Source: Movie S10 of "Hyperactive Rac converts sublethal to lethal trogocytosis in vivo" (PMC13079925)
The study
The authors express active Rac (Rac G12V) or a control protein in border cells, a small group of somatic follicle cells in the fly egg chamber, and examine how these cells interact with the much larger germline nurse cells. An egg chamber holds 15 nurse cells and one oocyte, surrounded by follicle cells.

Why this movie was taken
It is the control for a set of live-imaging movies of Rac G12V egg chambers with and without drugs. The stage 9 egg chamber carries slboGal4 driving UAS-LacZ (label "LacZ"), with no active Rac and no drug. Green: slbo4XPH-EGFP, border cell membranes (label "Border cells"); the slbo driver is also active in a few posterior follicle cells at mid stage 9. Magenta: UbiHisRFP, histone in nuclei (label "Histone"). Grey: transmitted light (DIC). Single panel, single z-slices, one frame every 5 min, clock 0 to 150 min. Scale bar 20 µm.

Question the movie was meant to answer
In a control egg chamber, what happens over time to the size and shape of the chamber and to the germline nuclei?

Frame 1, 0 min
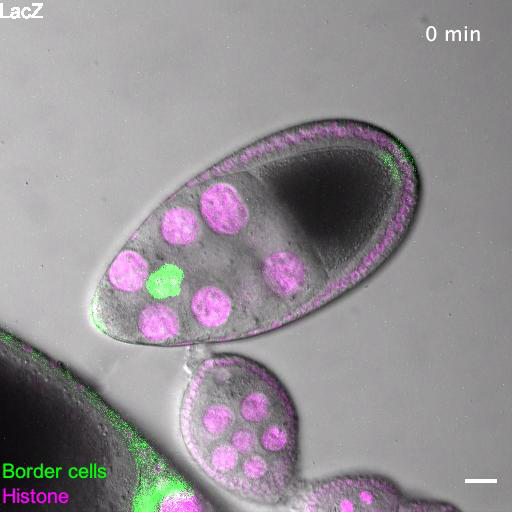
This stage 9 egg chamber is a germline cyst wrapped in a somatic follicular epithelium, and it is midway through a growth step in which 15 polyploid nurse cells supply the oocyte through ring canals. The oocyte fills the posterior end, dark in transmitted light because yolk scatters it. Columnar follicle cells cover the oocyte and still reach slightly over the nurse cells, while the more anterior follicle cells have flattened, which fits mid stage 9.

The border cells have already left the anterior epithelium and lie as one compact cluster between nurse cells, roughly a third of the way to the oocyte. In wild type, Rac-driven protrusions, guided by oocyte-derived ligands for PVR and EGFR, pull the cluster along this path by gripping nurse cell E-cadherin. No long protrusion shows in this slice. The slbo reporter also marks cells at the anterior tip and posterior pole.

Six nurse cell nuclei lie in this plane, large and rounded with textured histone signal and no sign of condensation or collapse, so the germline looks healthy. Because these border cells express only LacZ, the movie tests whether the chamber keeps its size, shape and nuclei when Rac is not hyperactivated. Younger chambers in the same string, with smaller nuclei, and part of an older one lie alongside.

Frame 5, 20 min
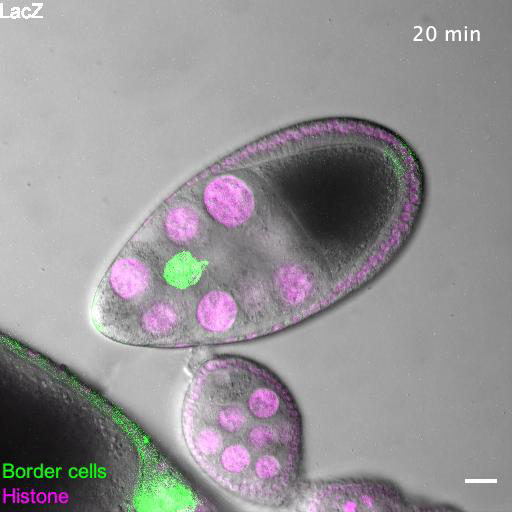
The border cells are migrating as one cohesive cluster toward the oocyte, advancing about 13 µm past the neighbouring nurse cell nuclei in 20 min. That is about 0.65 µm/min, close to the 0.64 µm/min average reported for normal clusters (PMC9556596). The front first shows two short corners, then by 15 to 20 min a single small protrusion aimed at the oocyte. Probably one leading cell has come to dominate: in other work, guidance receptors favour Rac activity in the leader's protrusion, while actomyosin cables around the cluster restrain its followers (PMC9556596). Here that Rac activity is endogenous, since these cells carry only LacZ.

The nurse cells let the cluster pass without visible damage. The chamber keeps a smooth oval outline but is already slightly larger, about 3% wider and 1% longer, too little yet to separate growth from a change of plane. The small anterior nucleus that dims and blurs and the large one that sharpens most likely reflect a shift of the optical plane, because nuclei in the younger chamber change focus too, so neither signals nuclear shrinkage or growth.

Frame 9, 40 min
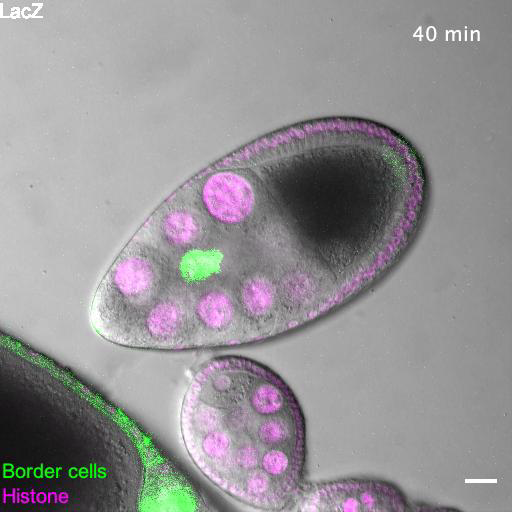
The border cells are probably using the front protrusion as an anchor and drawing the rest of the cluster up behind it. The protrusion lengthens and thickens until about 35 min, then its tip gains almost nothing as the rear keeps closing in, so by 40 min it has merged into a broad, blunt front. The cluster stays in one piece and advances another 10 µm or so, a little slower than in the first 20 min. In wild-type border cells, Rac-driven actin builds such protrusions and myosin contracts the rear; neither is labelled here. A passing bulge on the cluster's flank at 30 min could be a follower shifting position or squeezing between nurse cells.

The chamber's length barely changes, but it keeps widening, by about 3% in this interval and 6% since the start, so it is becoming slightly rounder. Growth, flattening in the dish or a plane nearer the chamber's middle could each do this. The anterior nucleus that had dimmed is clearer again, while the one nearest the oocyte fades and its neighbour sharpens. With similar swaps in the younger chamber, this supports a focus shift, and no nurse cell nucleus shows collapse.

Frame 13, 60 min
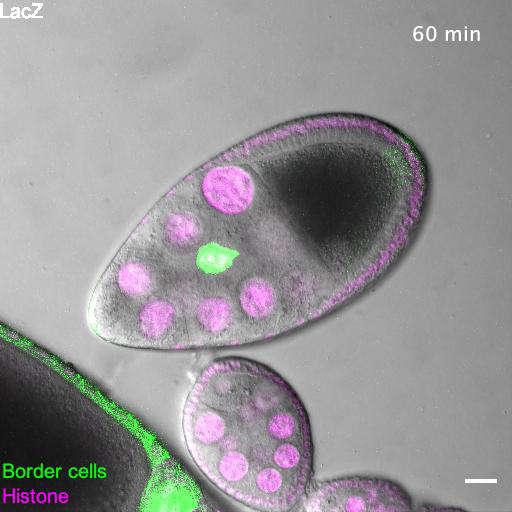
The border cells run through a second cycle of reaching forward and then catching up, which strengthens the idea that the front protrusion serves as an anchor. A new narrow protrusion appears by 45 min and extends toward the oocyte until 50 min, stretching the cluster. Its tip then nearly stalls while the rear closes in, so by 55 min the cluster is shorter and rounder with only a stubby knob in front, and by 60 min the front narrows to a point again. The cluster advances about 10 µm, so its pace is holding. Growing one protrusion at a time from the same side fits endogenous Rac kept polarized by guidance signals, though Rac activity is not imaged here. The pale spots inside the cluster are probably border cell nuclei now in plane.

The nurse cell nuclei stay round and textured beside the passing cells. The chamber keeps its smooth oval shape but is now about 8% wider and 3% longer than at the start. The steady gain points to real enlargement in this plane, and since width outpaces length, some flattening or swelling in culture may add to growth.

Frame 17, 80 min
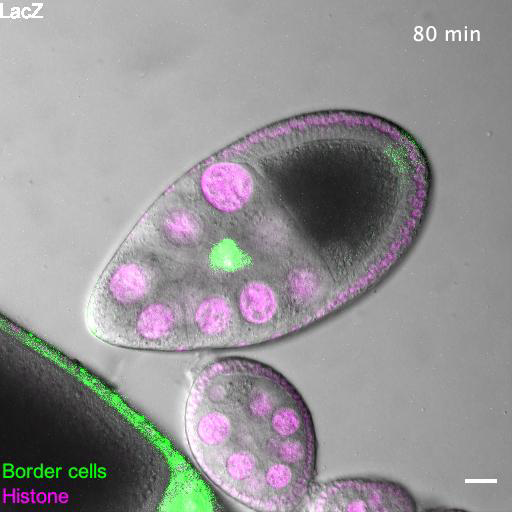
The border cells pause briefly, then advance again, which suggests that not every protrusion gets a firm enough hold to pull the cluster. The point seen at 60 min is withdrawn by 65 min, leaving a round cluster that has barely moved. A new narrow protrusion reaches toward the oocyte at 70 min, its tip stalls while the rear closes in by 75 min, and front and rear then advance together. The anchor idea therefore fits the second protrusion but not the first. The net advance is about 8 µm, slightly less than before. By 80 min the leading corner lies on the other side of the front, so the cluster may have turned or changed leader.

The chamber, still smooth and oval, gains about 3% in width and 1% in length over these 20 min, as it has in each earlier interval. Such a steady trend is unlikely to come from focus alone, but slow stage 9 growth and flattening in the dish both remain possible. Nurse cell nuclei remain large and round. Several look sharper or wider, as do some in the younger chamber, so focus is likelier than swelling.

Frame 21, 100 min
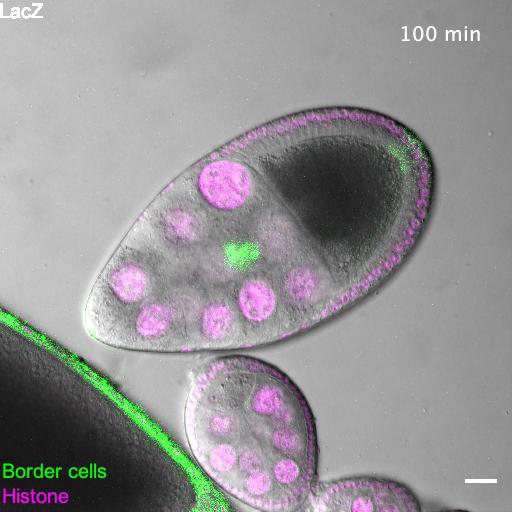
The border cells are still moving toward the oocyte as one cluster, with no single protrusion dominating. The leading corner seen at 80 min is withdrawn by 85 min while the rear moves up, leaving a rounder cluster. The front then advances between 85 and 95 min with low, changing corners, and by 100 min the cluster has two short lobes with a shallow notch between them. Net advance is about 8 µm, so the pace holds without the long reach of earlier cycles. From 90 min the cluster's profile shrinks, by about a fifth, and its membrane signal turns grainy, so it is probably starting to leave this plane. The cells may be sharing or exchanging the lead, or an anchoring protrusion may lie outside the slice.

The chamber stays smooth and oval and gains another 2 to 3% in width and 1 to 2% in length, now about 14% wider and 6% longer than at the start, which rules out shrinkage. Nurse cell nuclei keep rounded outlines and textured histone. One beside the lower follicle layer looks narrower after 90 min, but nuclei in the younger chamber also shrink or blur, so a focus shift explains this better than condensation.

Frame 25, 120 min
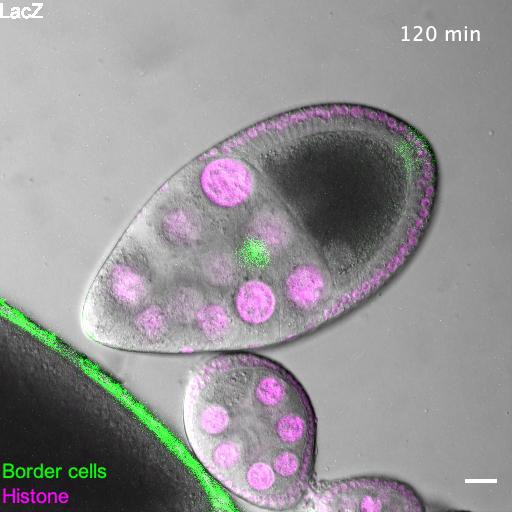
The border cells are still heading toward the oocyte, but this slice is losing them further: their membrane signal dims and the cluster's profile keeps shrinking, to a fuzzy round patch by 120 min. The slice is probably cutting its edge, through a focus shift, the cells moving around a nurse cell in depth, or both; loss of cells is unlikely. The two lobes disappear by 105 min and the patch is briefly drawn out obliquely at 110 min. The visible patch then advances, for a net of roughly 7 µm. Any larger protrusion may lie outside the plane.

The nurse cell nuclei show no collapse. The nucleus I called narrower is now rounder though dimmer, supporting focus over condensation. An anterior one dims while one near the oocyte broadens, and abrupt swaps in the younger chamber again favour a shift in plane. The chamber stays smooth and oval, about 3% wider and 2% longer than at 100 min, so it continues to round up slightly as it enlarges. Slow stage 9 growth probably contributes, but growth alone normally makes a chamber more elongated (PMC4702167).

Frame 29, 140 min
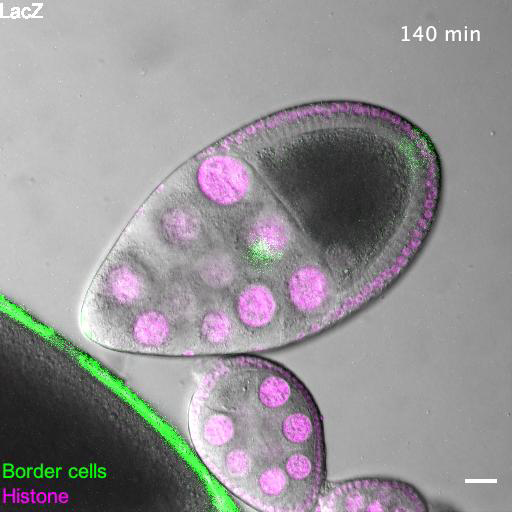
The border cells are still short of the oocyte, and their visible advance has become uneven. The patch moves about 5 to 6 µm in the first 10 min, then nearly stalls against the nurse cell nucleus lying between it and the oocyte. It brightens a little at 135 min and by 140 min is dimmer and fuzzier, with a faint lobe on its oocyte side. The cluster may be squeezing past that nurse cell above or below the plane, which would hide its progress, or it may be pausing again. The membrane signal overlying the nucleus is probably two depths blurred together, and is no evidence that the border cells are engulfing germline; the nucleus keeps its size and gets sharper.

Nurse cell nuclei show no collapse. A blurred anterior nucleus turns large and crisp while its neighbour fades at 130 min and returns, which is too quick for real growth or condensation and fits a focus shift. The chamber remains smooth and oval, about 3% wider and 1% longer than at 120 min, so the slow enlargement continues at the same pace even as the cluster stalls.

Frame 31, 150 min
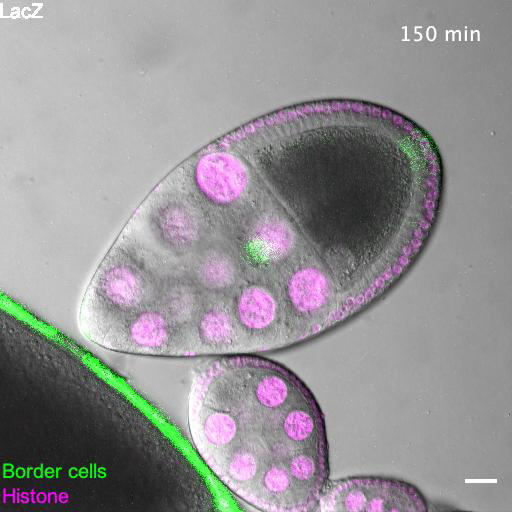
The border cells make no visible net progress toward the oocyte. Their fuzzy patch keeps the same place and size, still partly overlying the same nurse cell nucleus, and ends with its centre about 20 µm and its blurred leading edge about 10 µm from the oocyte. They have probably paused, although most of the cluster may be moving out of plane. The nucleus under the patch stays whole, and the overlap neither grows nor changes form, which gives no sign of engulfment.

The nurse cells keep large, rounded nuclei to the end. Two anterior ones blur or broaden while others stay crisp, as expected from a small focus shift. The chamber is again about 1% wider and slightly longer, its two ends moving apart. Its gains now add up to about 10% in length but over 20% in width, so it has enlarged and become rounder. Growth probably contributes, with flattening or swelling in culture a likely addition. With only endogenous Rac in its border cells, this chamber shows no shrinkage, buckling or nuclear collapse over 150 min.

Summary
The egg chamber enlarges steadily while somatic border cells crawl between germline nurse cells toward the oocyte. The compact cluster starts at about 0.65 µm/min and slows to about 0.4 by 80 min, a mean of 0.5, often by extending one front protrusion and then drawing up its rear (35–40, 50–55 and 70–75 min). Protrusions do not always pay off: one is withdrawn at 65 min, and the cluster also advances with only low corners at 85–95 min. This fits polarized endogenous Rac and gripping of nurse cells, both known from other work but not imaged here. From about 90 min the cluster progressively leaves the slice, and after 130 min it makes little visible progress beside a nurse cell nucleus, ending with its centre about 20 µm short of the oocyte. Nurse cell nuclei stay large and textured.

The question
In this LacZ control the chamber does not shrink or buckle. It stays a smooth oval but becomes rounder: length rises about 10% (232 to 255 µm) and width more than 20% (about 118 to 145 µm), so length over width falls from 1.9 to 1.7. The widening is nearly even from the first frames, so focus alone is unlikely. Growth alone may not explain it either. The area in this slice rises about 30%, against about 16% expected in 2.5 h from a growth curve built on fixed samples (PMC11708215), and chambers normally elongate as they develop (PMC4702167). Flattening or swelling in culture may add to growth. Two other control chambers in the same study also widen, by roughly 10% over 126 to 145 min. The Rac G12V chamber in the companion movie instead draws in its anterior end and later condenses its nuclei. Here the germline nuclei remain rounded and intact, and the big nurse cell nucleus near the oocyte holds a diameter of about 32 µm from 40 to 150 min while the chamber enlarges. Others blur or sharpen as the plane shifts. The movie answers clearly for outline and absence of collapse, but only partly for nuclear size, since single slices show only some of the 15 nurse cells. It is one chamber and cannot itself show what Rac G12V does.

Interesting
1. The edge of the columnar follicle layer retreats toward the oocyte on both sides of the chamber: it reaches about 37 µm past the nurse cell–oocyte boundary at 0 min and only about 15–20 µm by 150 min. This is probably the stage 9 follicle cell rearrangement, in which anterior cells flatten over the nurse cells (PMC7703951), running alongside border cell migration. Fairly sure; tracking follicle nuclei and the cluster in z-stacks would test whether the late slowing is real and whether the two movements stay in step.

2. The younger chamber also widens, by about 13%. It could be growing, but swelling in medium, flattening or reorientation could enlarge both chambers, and the main chamber's rounding makes such a shared cause more plausible. Moderate confidence; measure volumes in 3D and vary osmolarity.

3. In the older chamber, slbo-positive cells form an inward-pointing mass beside the oocyte, which slides toward the edge of the field and is nearly gone by about 105 min, so its loss is not a biological event. The reporter in the layer over the oocyte covers more of that layer from early on and looks brighter from about 90 min. The mass may be centripetal follicle cells or border cells at the oocyte. The signal is clear, its identity uncertain; use cell-type markers and z-stacks, which would also separate rising expression from focus.

